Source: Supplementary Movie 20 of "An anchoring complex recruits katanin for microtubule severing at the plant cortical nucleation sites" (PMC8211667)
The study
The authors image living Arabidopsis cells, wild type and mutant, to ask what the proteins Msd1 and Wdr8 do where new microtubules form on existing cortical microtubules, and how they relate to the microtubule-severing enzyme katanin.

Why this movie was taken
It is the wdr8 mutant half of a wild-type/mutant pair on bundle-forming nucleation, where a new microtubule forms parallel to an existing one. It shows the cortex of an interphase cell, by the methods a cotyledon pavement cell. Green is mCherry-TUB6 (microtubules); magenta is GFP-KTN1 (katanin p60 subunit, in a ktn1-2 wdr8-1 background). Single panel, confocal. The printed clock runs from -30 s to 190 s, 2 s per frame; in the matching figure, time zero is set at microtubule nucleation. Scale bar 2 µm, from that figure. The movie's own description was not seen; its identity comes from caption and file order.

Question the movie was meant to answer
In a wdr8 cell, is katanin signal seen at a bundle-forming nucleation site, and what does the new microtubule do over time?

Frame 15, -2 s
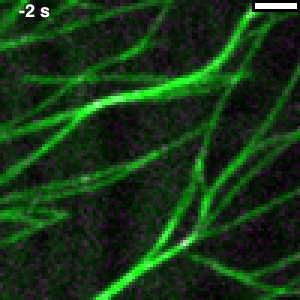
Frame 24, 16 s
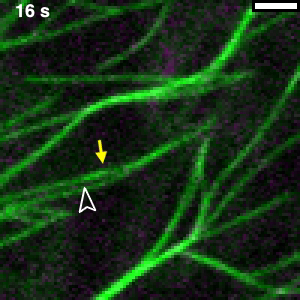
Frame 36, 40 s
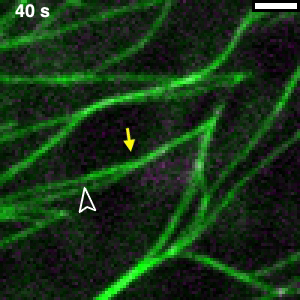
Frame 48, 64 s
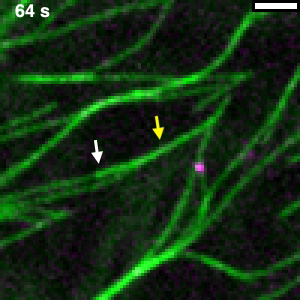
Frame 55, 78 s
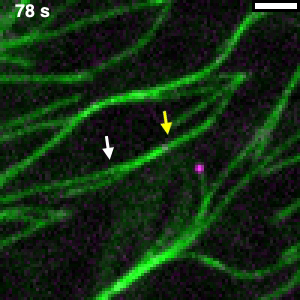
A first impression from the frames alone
KTN1 returns repeatedly to one fixed point on the mother with no visible junction and no break. Seen: a pale KTN1 overlap lies at nearly the same point of the mother at 6 s (frame 19), 38-40 s (frames 35-36) and 74-78 s (frames 54-55), within roughly 0.2 µm as judged from the close-ups. A fainter one may recur near 164 s. The notes treated the 74-78 s spot as unrelated to anything earlier. The mother stays continuous, and the daughter's leading end arrives there around 74-78 s. Established: katanin is expected mostly at crossovers and nucleation sites. Inference: the mother may carry a lasting landmark, such as a silent γ-tubulin complex, a lattice defect, or the hidden end of a bundled filament. Katanin may sample it without cutting, perhaps because anchoring or activation fails without Wdr8. Chance overlap of noise with bright tubulin is the main alternative.

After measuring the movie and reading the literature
Katanin flashes cluster weakly, no proven hotspot
In one plant cell, the microtubule-cutting enzyme katanin flashed three times within about 0.3 micrometres on a microtubule without cutting it there, but that many flashes somewhere along the microtubule is expected by chance, so a special landing place is not shown.

What is missing comes first: raw KTN1 images and a gamma-tubulin or damage marker are not available, so the proposed landmark cannot be tested directly, and the case is one point on one microtubule in one cell.

Katanin is expected at crossovers and nucleation sites, so repeated visits to plain lattice would suggest something hidden there. The flashes exist: three episodes, at 6, 38-40 and 74-78 s, within about 0.3 µm. The first and third centres nearly coincide; the second is 0.19-0.30 µm away, comparable to the measuring error, and appears while a diffuse cloud passes. The proposed 164 s return is below threshold. The mother does not break there and no crossing strand is visible.

Neighbouring frames share noise (correlation 0.47, then none), as two-frame averaging would give. The 6 s flash is therefore about one weak sample. The others are about two samples, roughly 4 s, close to purified katanin's dwell on microtubules. That they are single katanin landings is inference.

Is the clustering more than chance? By event count, no: 3 of 13 events in one short window somewhere on this mother is expected in 88% of random draws, and 3 of 20 over the whole movie in 99.96%; another stretch has five. Across the image, 10.1% of microtubule pixels have three or more episodes, against 8.2% for Poisson. A real junction punctum gives 33 hit frames. By brightness, partly yes: in frames 15-60 the point stands out (p<0.0003), keeps p about 0.02-0.03 without the bright episodes, and ranks in the top 1.9% of junction-free pixels. A weak excess persists about 0.3 µm ahead in frames 60-88, though not at the point itself. These tests were made after the place had been chosen.

In four other movies, equally long and with junctions masked, such sites occur at 1.5 and 9.2% (wild type) and 3.9 and 4.2% (wdr8), against 10.3% here, and exceed their Poisson rates. Recurrent lattice signal therefore occurs in both genotypes; no effect of Wdr8 can be read from it. Fig. 6 shows crossover severing alike in both.

Fig. 3g's kymograph of this microtubule already shows scattered specks without a track, and Fig. 3d treats lattice KTN1 as background. A review leaves katanin nibbling without severing open in plants. Best reading: ordinary brief landings and noise, noticed where they happened to cluster (about 72%). A temporary local landmark remains possible (15-18%).

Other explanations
1. A temporary local feature (quiet gamma-tubulin complex, lattice defect, buried filament end) visited by katanin: about 18%. For: the excess measures listed above; centroids agree within measuring error. Against: event counts do not need it; no excess at the point itself after f60; no marker. A small static green step near x=163-166 may be focus or a moving front.
2. Passage of growing ends: about 5%. An unmarked earlier filament (starts x about 130, f6-8) passes x=166 at f17-20 and the annotated daughter at about f54-57, so 2 of 3 flashes have an end nearby. Against: the third has none, and aligning KTN1 to the fronts elsewhere gives mean Z <=0.8 with no travelling spot.
3. Noise or crosstalk only: about 5% for all three. KTN1 background and spread rise with tubulin signal and the published KTN1 panels faintly outline microtubules. Enough for the 6 s spot, poor for f53-55.
4. Katanin held inactive because Wdr8 is missing: no evidence. Comparable sites occur in wild type (2 of 2 movies, 1.5% and 9.2%), and Fig. 6 shows crossover recruitment and severing alike in both genotypes. Activation was not tested at this point.
5. Drift or codec: drift <0.3 px per 10 frames.

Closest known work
PMC8211667 (opened): same movie; specks visible in Fig. 3g and lattice KTN1 plotted as background in Fig. 3d; no test of recurrence. PMC3521757 (opened): nearest mechanism; purified katanin lands, diffuses and leaves microtubules, 4.0 s dwell in ATP; in vitro, no fixed point. PMC10095862 (opened): review; katanin favours damaged lattice in vitro, seldom severs along the lattice in wild-type plants, and whether it nibbles without severing is open; no recurrence data. PMC6727635 (MAP65-1 bundling inhibits katanin binding): not openable, known only through that review. Left as new: only a weak, post-hoc cluster at one point in one cell.

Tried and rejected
Not runnable: raw KTN1 kymograph, gamma-tubulin or damage marker, more wdr8 bundle events (paper has three; one movie).
Withdrawn after rechecking: (a) 'wild type recurs at least as much': equal-length, junction-free counts are mixed, 1.5% and 9.2% v 3.9, 4.2 and 10.3% in wdr8; (b) the second spot being clearly elsewhere: its offset (0.19-0.30 µm) is comparable to the measured error bound; (c) that all excess vanishes after f60: true at x=163-166 along the mother, but x=172 keeps a weak excess, and a fixed-position measure gives mean Z 0.48-0.53 at x=163-166 against 0.15-0.89 at other points (a local maximum, so biased upward).
Tested: shift nulls, clipping and leaving events out; image-wide episode map; front alignment; crossing strand in averages. A different cluster on the same mother, x=136-142, near an unmarked filament's start, has excess in f60-111 (p=0.004-0.022) but none in f60-88 and its event count is within chance (P=0.30); the traced path jumps strands after about f90, so it is not interpreted.

